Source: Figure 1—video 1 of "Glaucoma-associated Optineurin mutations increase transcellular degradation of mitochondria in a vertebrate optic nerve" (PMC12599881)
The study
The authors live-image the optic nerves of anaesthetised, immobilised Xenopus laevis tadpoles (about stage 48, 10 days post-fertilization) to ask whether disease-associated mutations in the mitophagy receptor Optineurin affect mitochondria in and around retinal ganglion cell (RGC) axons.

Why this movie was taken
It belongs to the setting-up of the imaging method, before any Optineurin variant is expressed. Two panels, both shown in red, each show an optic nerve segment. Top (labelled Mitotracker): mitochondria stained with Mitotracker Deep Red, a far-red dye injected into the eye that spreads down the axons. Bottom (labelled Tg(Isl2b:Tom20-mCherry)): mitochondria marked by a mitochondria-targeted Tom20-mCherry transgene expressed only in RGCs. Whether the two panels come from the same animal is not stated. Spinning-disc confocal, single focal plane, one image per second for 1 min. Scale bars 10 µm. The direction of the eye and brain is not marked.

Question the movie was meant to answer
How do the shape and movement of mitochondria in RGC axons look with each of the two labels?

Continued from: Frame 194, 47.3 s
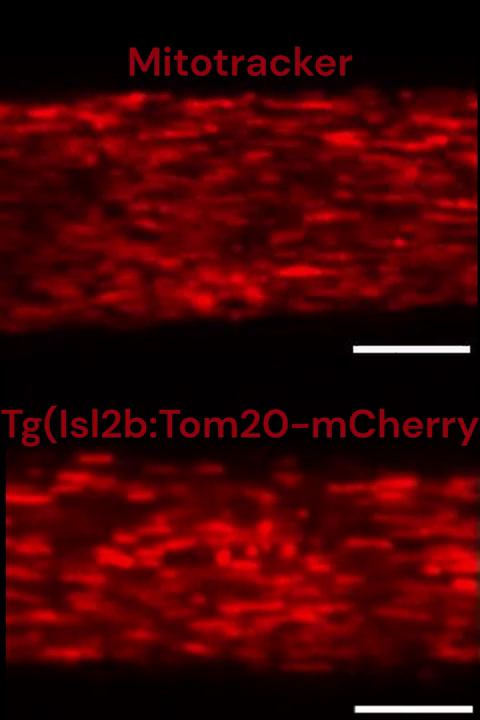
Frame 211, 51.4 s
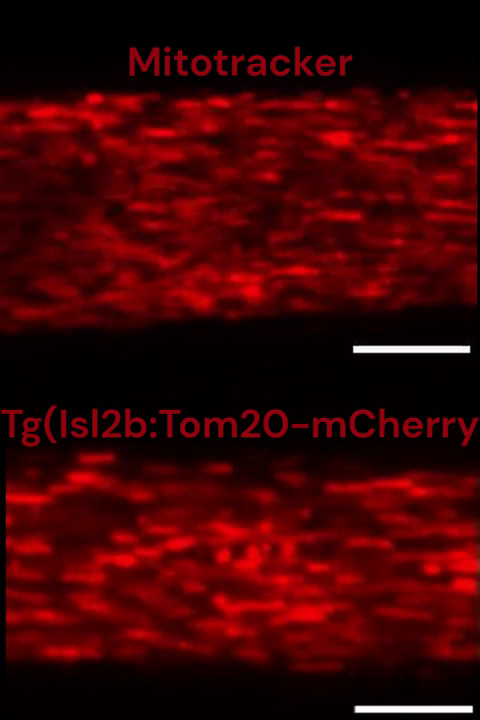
RGC axons send a mitochondrion straight through the site of the round bodies. In the Tom20-mCherry segment, a rod that had been approaching from beyond them travels about 5 µm at roughly 1.2 µm/s, passing beneath one round body and reaching the next by about 51 s. The bodies it passes keep their places, so transport in at least one axon beside them is not blocked. The largest round body, however, is now only about 1.3–1.4 µm wide, continuing a gradual narrowing that probably reflects a slow shift in depth.

At the margin, the compact body keeps sliding along the thin rod, covering about 2 µm but slowing from about 0.7 to nearer 0.4 µm/s. It draws the wedge into a slender, continuous-looking line nearly 9 µm long; aligned rods still explain the line better than fusion. Below the round bodies, a small mitochondrion sits at the end of a long strand that stays put.

In the Mitotracker segment, a mid-nerve mitochondrion advances 2–2.5 µm along a stationary rod, near 0.6 µm/s. Closer to one margin, the bright compact mitochondrion holds station, probably docked. A row of small mitochondria appears between them at about 49.5 s, with no clear parent rod to suggest fragmentation.

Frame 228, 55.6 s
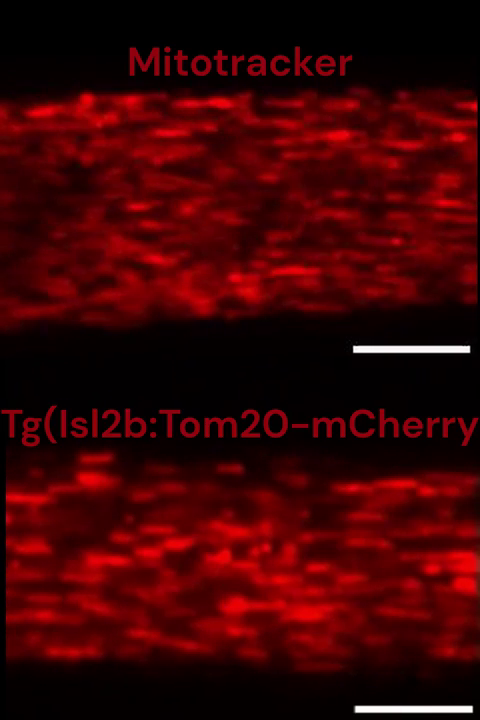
RGC axons complete a passage through the round Tom20-mCherry bodies, which explains part of their changing look. The rod that entered the site moves on about 3 µm, overlapping one body as a short rod-like patch at about 53–54 s and emerging on its far side by about 55.6 s. That body is still there afterwards. The largest body, by contrast, fades out after narrowing gradually, leaving only small spots. It is not seen travelling away, and it had widened again when focus shifted at 27 s, so leaving the focal plane is likelier than degradation.

Below them, the small mitochondrion at the end of a long strand starts moving along it at about 54 s, so that end briefly looks like a compact body about 2 µm wide. Overlap explains this better than a rod rounding up. At the nerve margin, a short rod advances about 0.8 µm, near 0.2 µm/s, and the compact body followed earlier has slowed to about the same pace.

In the Mitotracker segment, the bright compact mitochondrion and a rod near the opposite edge hold station, probably docked. The mid-nerve mitochondrion leaves the stationary rod it had overlapped and travels on 3–4 µm at about 0.9 µm/s.

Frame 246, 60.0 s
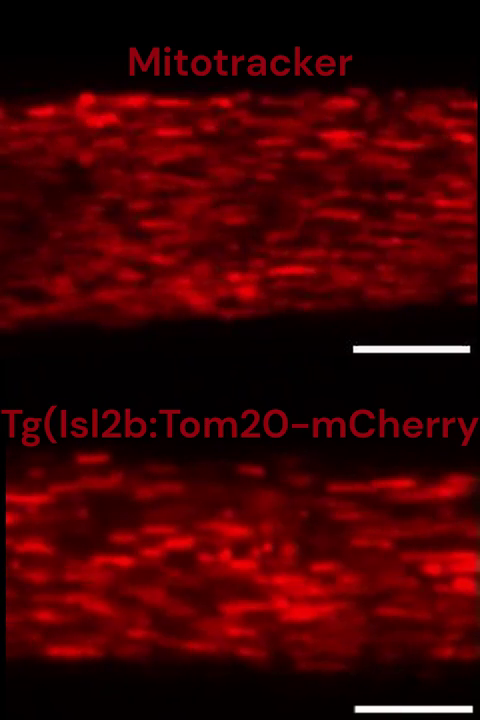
RGC axons are still moving several mitochondria past many that stay put, as throughout this minute. In the Tom20-mCherry segment, two short rods at the nerve margin each advance about 1.7 µm in the same direction, near 0.4 µm/s, while the separate marginal rod beside one of them, parked since about 30 s, hardly moves. One of the two has sped up from about 0.2 µm/s. Independent movement suits motor-driven transport better than nerve drift.

The compact body below the round bodies does not thin in place: the mitochondrion that made it travels on along the strand by about 3 µm, near 0.8 µm/s, leaving a slender rod behind. Rounding is therefore excluded there. At the round-body site, the rod that passed through now rests about 1.5 µm beyond one body, which accounts for the patch separating into spots. Several of the original bodies keep their places, one of them dimmer, while the largest is no longer seen. They remain a stationary cluster of mitochondria or degrading material that slow defocus probably also affects.

In the Mitotracker segment, several bright rods hold station, probably docked, and the mitochondrion that had paused mid-nerve earlier keeps advancing at about 0.5 µm/s.

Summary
Retinal ganglion cell axons keep a dense mitochondrial supply, moving many mitochondria in both directions past others that hold station. In other neurons, kinesin and dynein drive this traffic along microtubules and docking holds the rest; here the motors are inferred. In the Tom20-mCherry segment, a marginal rod travelled about 5 µm during the first 17 s, slowing from 0.4 µm/s, and stayed parked within about 1.5 µm of its stopping place to the end. Another ran over 20 µm along the same margin (20–55 s), crossing one that ran about 10 µm the opposite way (29–38 s). In the Mitotracker segment, a small marginal mitochondrion ran about 20 µm at 0.95 µm/s (11–33 s), and a bright one stood still to 22 s, ran 6 µm, paused, backed up about 1 µm and ran on. Apparent joining and parting mostly fits such mitochondria sliding past others, probably in neighbouring axons. One abrupt change, at 27 s in Tom20-mCherry only, is probably a depth shift. A cluster of round bodies kept its site throughout; its largest member narrowed and faded by 54 s, probably from slow defocus. Neither segment showed clear fission, fusion or mitophagy.

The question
The movie answers this well for movement and partly for shape. With both labels, mitochondria are mainly rods about 1–5 µm long aligned with the axons (0.0 s); Mitotracker gives a finer, denser weave and Tom20-mCherry more separable rods, plus round bodies. Both labels report runs throughout the minute, mostly 0.2–1.5 µm/s, with pauses and at least one brief reversal. Traffic is clearly two-way in both, with about two-thirds of the moving signal going one way. About two-thirds of the brightest Tom20-mCherry spots, and just over half of the Mitotracker ones, still had a bright mitochondrion in place 10 s later. In cultured retinal ganglion cells, too, axonal mitochondria move both ways or stay still (PMC9983700). True lengths, the exact moving fraction and outward versus return transport remain unresolved, because axons overlap, focus drifts and eye and brain are unmarked. The labels cannot be ranked from one segment each.

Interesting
1. A cluster of round Tom20-mCherry bodies stays at one site while rods pass close by, and one rod travels straight through it (49–56 s). It could be stalled or degrading mitochondria, or material shed to glia. I am confident of the stationary site and of the passage, but not of its identity. Markers for autophagosomes, lysosomes, axon membrane and glia, imaged in depth, would test this.

2. Individual mitochondria pause and run independently of their neighbours (Mitotracker, 22–28 s and from 38 s), suggesting local control of motor engagement or docking. I am confident of the behaviour, not its cause. Sparse labelling with calcium imaging, or disrupting Miro or syntaphilin, would test it.

3. Mitotracker shows curved or oblique signal (9.6 s) and pale oval outlines, stationary from the first seconds to about 20 s, that do not follow the axons. These could be glial mitochondria or swollen axonal profiles; my confidence is low. Co-imaging the dye with Tom20-mCherry and a glial membrane marker in z-stacks would tell.

